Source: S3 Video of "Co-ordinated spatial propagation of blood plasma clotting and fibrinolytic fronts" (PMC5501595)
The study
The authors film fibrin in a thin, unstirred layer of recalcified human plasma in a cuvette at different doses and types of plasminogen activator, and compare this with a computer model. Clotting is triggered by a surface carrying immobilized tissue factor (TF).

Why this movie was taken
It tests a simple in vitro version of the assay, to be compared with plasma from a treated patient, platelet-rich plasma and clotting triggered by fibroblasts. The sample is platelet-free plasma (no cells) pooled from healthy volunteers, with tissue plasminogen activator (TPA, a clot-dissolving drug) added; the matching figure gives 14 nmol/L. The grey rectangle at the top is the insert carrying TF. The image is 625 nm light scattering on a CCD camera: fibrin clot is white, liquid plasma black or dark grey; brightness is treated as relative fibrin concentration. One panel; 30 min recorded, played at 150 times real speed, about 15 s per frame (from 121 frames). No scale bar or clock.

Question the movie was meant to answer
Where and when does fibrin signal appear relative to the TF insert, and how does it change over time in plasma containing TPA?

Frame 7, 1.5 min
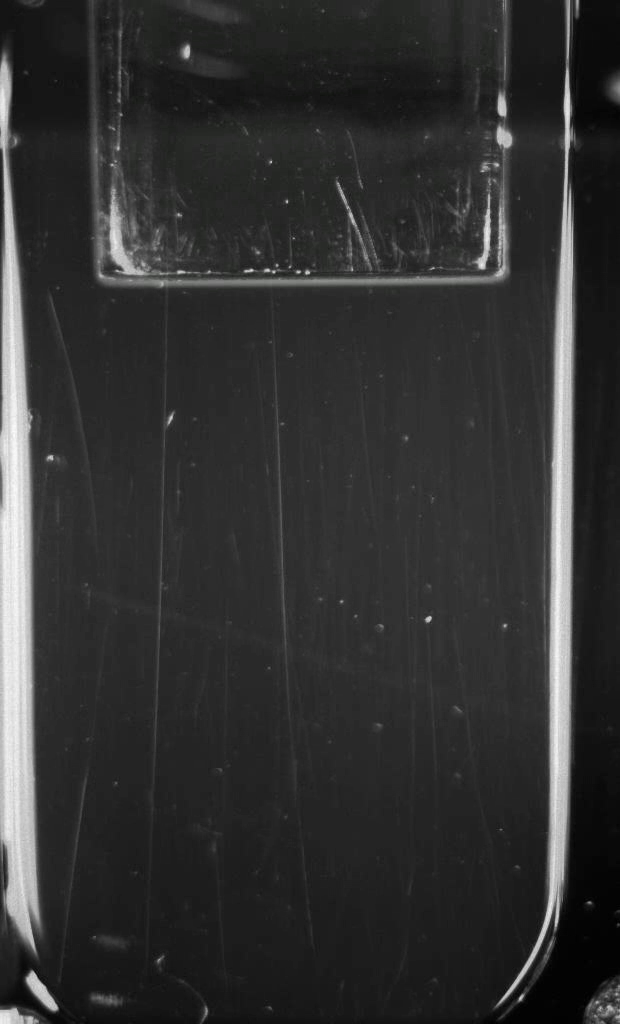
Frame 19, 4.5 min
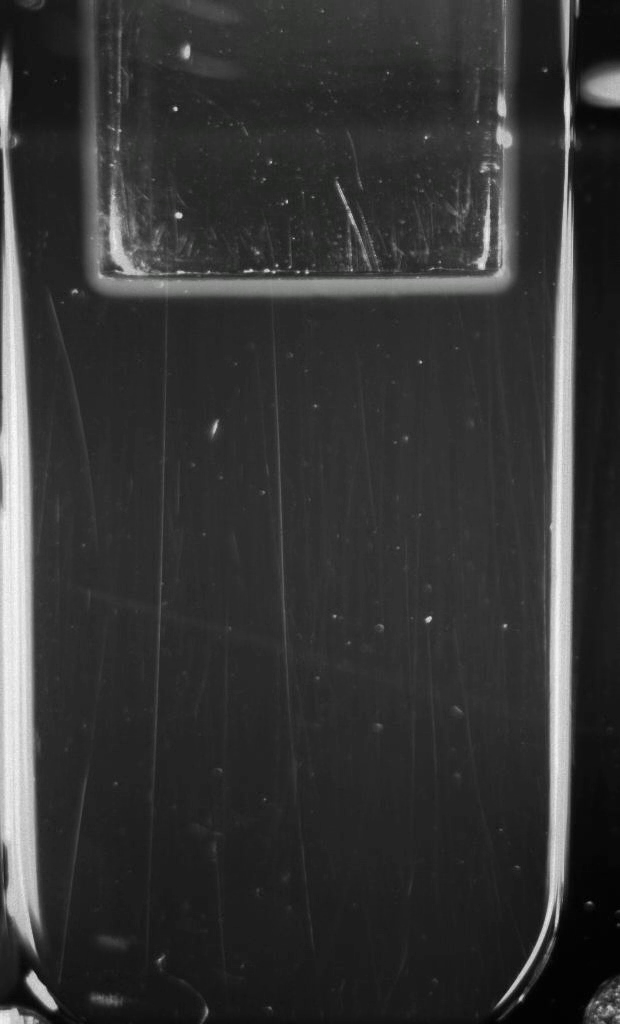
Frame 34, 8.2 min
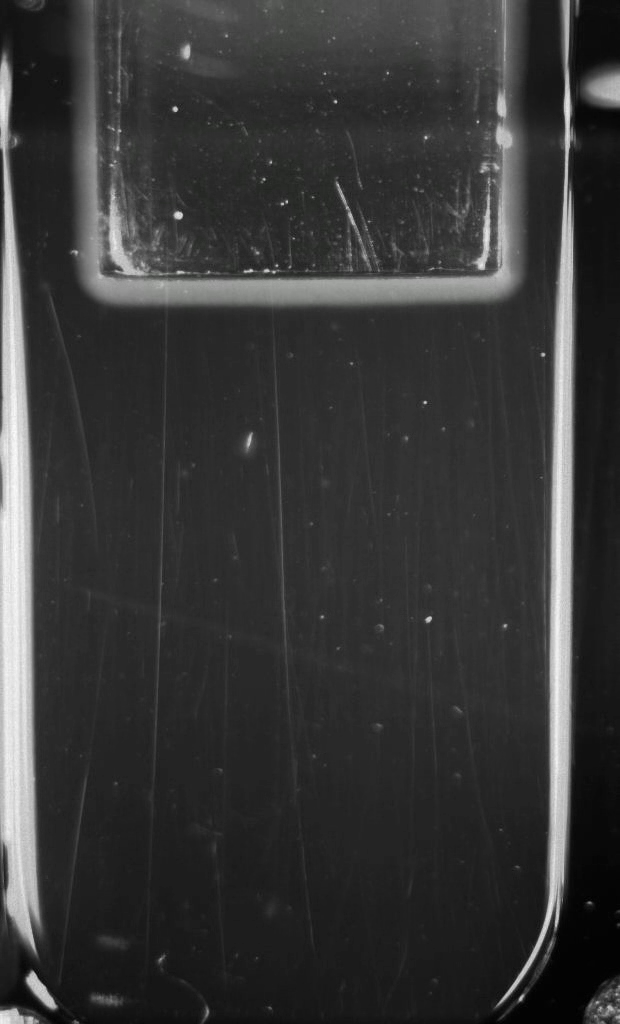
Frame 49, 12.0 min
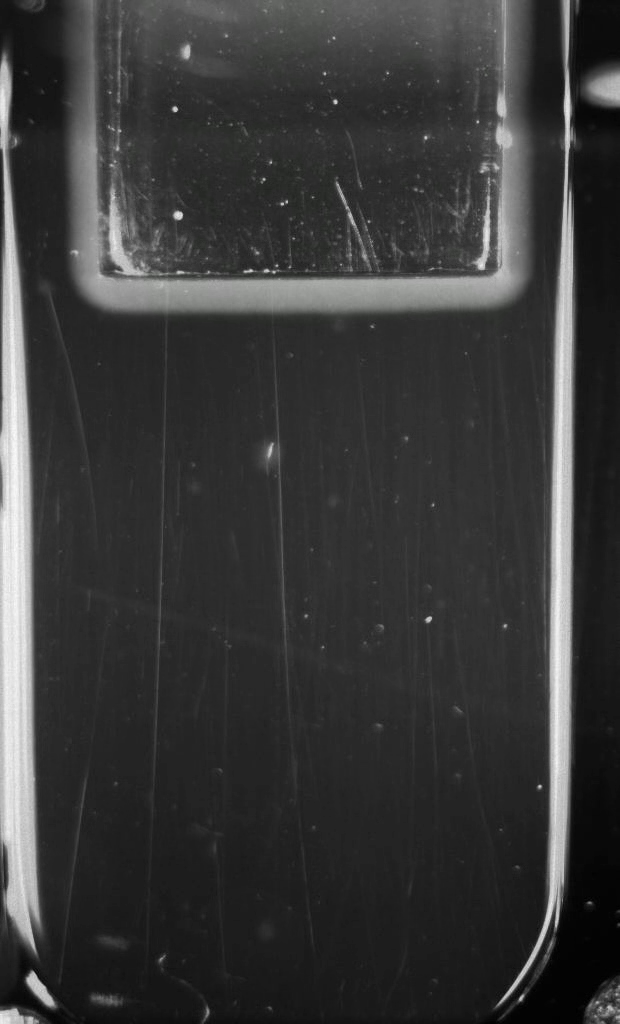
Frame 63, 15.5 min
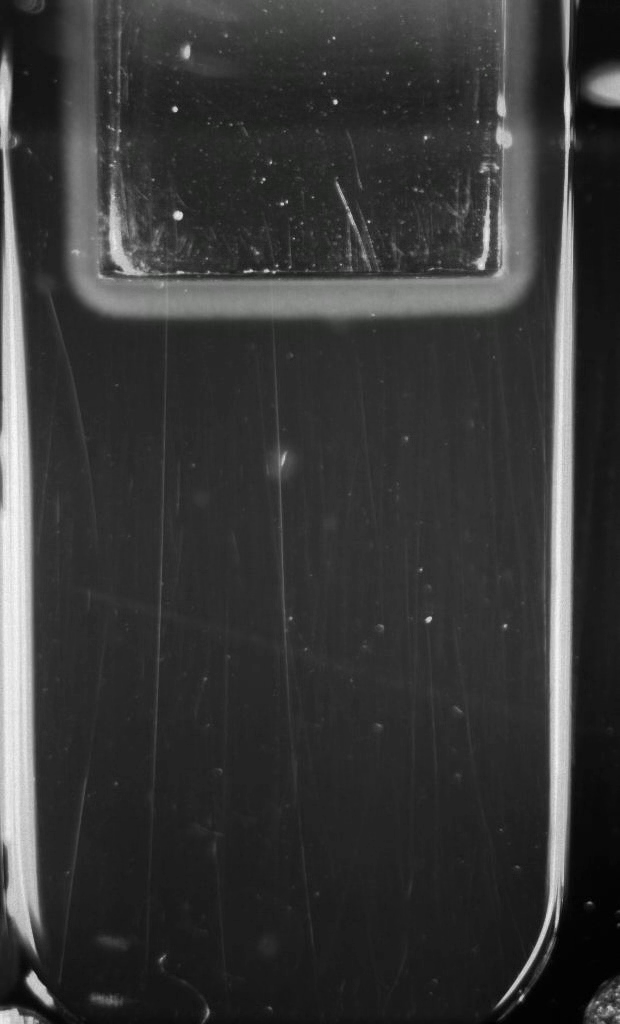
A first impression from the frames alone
Plasma particle is arrested beside the growing clot, held for about 19 min, then released and carried up again when local fibrin reaches lysis age. Seen: a particle rises along the cuvette wall in the first minutes, slows steadily, and stops by about 6 min just outside the visible side edge of the clot. Scattering fibrin reaches it later, at about 10 to 12 min. It stays almost fixed until about 24 min, creeps at 24.8 to 25.5 min, then moves steadily up beside the insert until 30 min. Inference: the particle acts as an accidental probe of gel mechanics. Its release comes about 13 to 15 min after the visible front reached it, close to the fibrin lifetime measured beneath the insert. It also stopped several minutes before visible fibrin surrounded it, so a weak, poorly scattering network may precede the optical front. It seems to start moving while the side band nearby still scatters, so the network may lose its hold before its scatter. Alternatives are clot at another depth, temporary sticking to plastic, or a change in flow. The notes do not mention this particle.

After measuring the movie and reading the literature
Clot edge traps a particle, then frees it
A stray speck rising through plasma stops as the growing clot reaches it, stays almost fixed for about 18 minutes while the fibrin band passes over it, and rises again at its earlier speed once the dissolving rear edge arrives, as expected if fibrin first embeds it and then lets it go.

The tests that would settle this cannot be run on these files: particle depth, a known force, many tracers and a matched control without activator. What follows rests on few particles: full hold-and-release in 2, in 2 of 6 movies, and partial release in 1 more.

As fibrin spreads from the tissue-factor insert and is dissolved from behind, a bright speck in the left channel is caught and later let go. It rises, slowing to about 8 px/frame by 5 min, then stops at 6.0 min just outside the visible clot edge. It stays almost fixed for 18 min while the band passes over it. At 24.0 min, on the band's inner side, it creeps; by 26.75 min it rises again at about 8 px/frame, its speed before arrest.

Its site crosses the authors' 20% clot threshold at 7.75 min and 50% at 10.0 min, and falls below 50% at 24.25 min. For this speck, restart coincides with half-maximal lysis. The reader's observation holds, with two corrections: fibrin arrives earlier, and release is on the lysed side.

A faint second speck was falling while the first rose, and also stopped at 5-6 min; a third fell freely in the same channel while the first was held. A simple halt of flow is therefore unlikely, though circulation at different depths is not excluded. In the patient's TPA-treated plasma (S2) a speck was held to about 20 min and then moved. The plasma without activator gave only one weak candidate. Embedding and release by fibrin is the best reading of the main speck, about 80%. The cause, the buoyant drive and the depth are inferred.

Two further claims are weak. Two of 3 specks stopped before visible clot (at most 5% scatter), but the S2 speck still moved at 13-22%. The levels at first movement were about 42%, about 65% and 14-19%, so loss of hold before loss of scatter is not general and no fixed level exists. A speck that seemed to stop in clear plasma had landed on a separate clot island. Another slowed to near rest well outside the band, so slowing alone is no sign of the front.

The source text, Figs 1 and 3 and appendix passages I read do not mention particles or mechanics; Figs 2 and 4-7 were not opened. Bead motion as a probe of plasma gelation is known (PMC4456080). What remains new is a single, unplanned record of one particle crossed by both fronts: a modest case of a known kind.

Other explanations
(1) Temporary sticking to plastic: does not predict restart at the lysis crossing, but depth was not measured, so not excluded; about 8%. (2) Flow stopping and restarting: C fell while A rose and B fell freely in the channel at 9-19 min while A was held, so fluid nearby was mobile; opposite limbs of a convection cell remain possible; about 6%. Equal speed before and after is compatible with buoyancy or steady flow. (3) Clot at another depth, A resting against its edge: a variant of the main reading that would remove the early-grip claim; about 50% for that sub-claim. (4) Tracking, drift or compression artefact: excluded for A (raw frames, static marks move 0.1 px or less); not for exact S2 times. (5) Spontaneous clot island: explains B, not A. (6) For C, entrainment with the outward-moving band or a blurred faint peak could give its late 6 px creep; not excluded.

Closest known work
PMC4456080 (opened, passages): microbeads in plasma pushed by ultrasound and tracked from before the gel point to solid clot; says bead motion stops once the gel is stiff relative to the force. Same principle for arrest; differs in controlled force, no moving front, and no release on lysis in the passages read. PMC5501595 (source, opened): same movie, both fronts by scatter, no particles. Abstracts only, not opened: PMC3909194 (spontaneous clot islands in this assay), PMC5547096 (lysis fronts), PMC10830469 (internal lysis by pore expansion). Left as new: one unplanned record of a particle held and then released as both fronts cross it. That fibrin traps particles and lysis frees them is established knowledge.

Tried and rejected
Automatic linking of spots gave false stop-and-go tracks from static marks; discarded for manual seeds and kymographs, so selection is not blind. B first looked like arrest in clear plasma, but it landed on a clot island. Against a simple reading: another speck at the far left of the channel (x about 28) slows smoothly from about 6 min and nearly stops by 27-30 min, well outside the main band and with its own halo; a right-side particle stops near y=290 at about 26 min and was not compared with local scatter; A slowed more than twofold before meeting the clot; C began to creep before its half-maximum lysis crossing; the S2 speck moved down, then up and sideways after release, not like simple sinking. The inward 3-4 px shift of A while held may be a background-gradient effect. No length scale, so no force or stiffness was calculated.

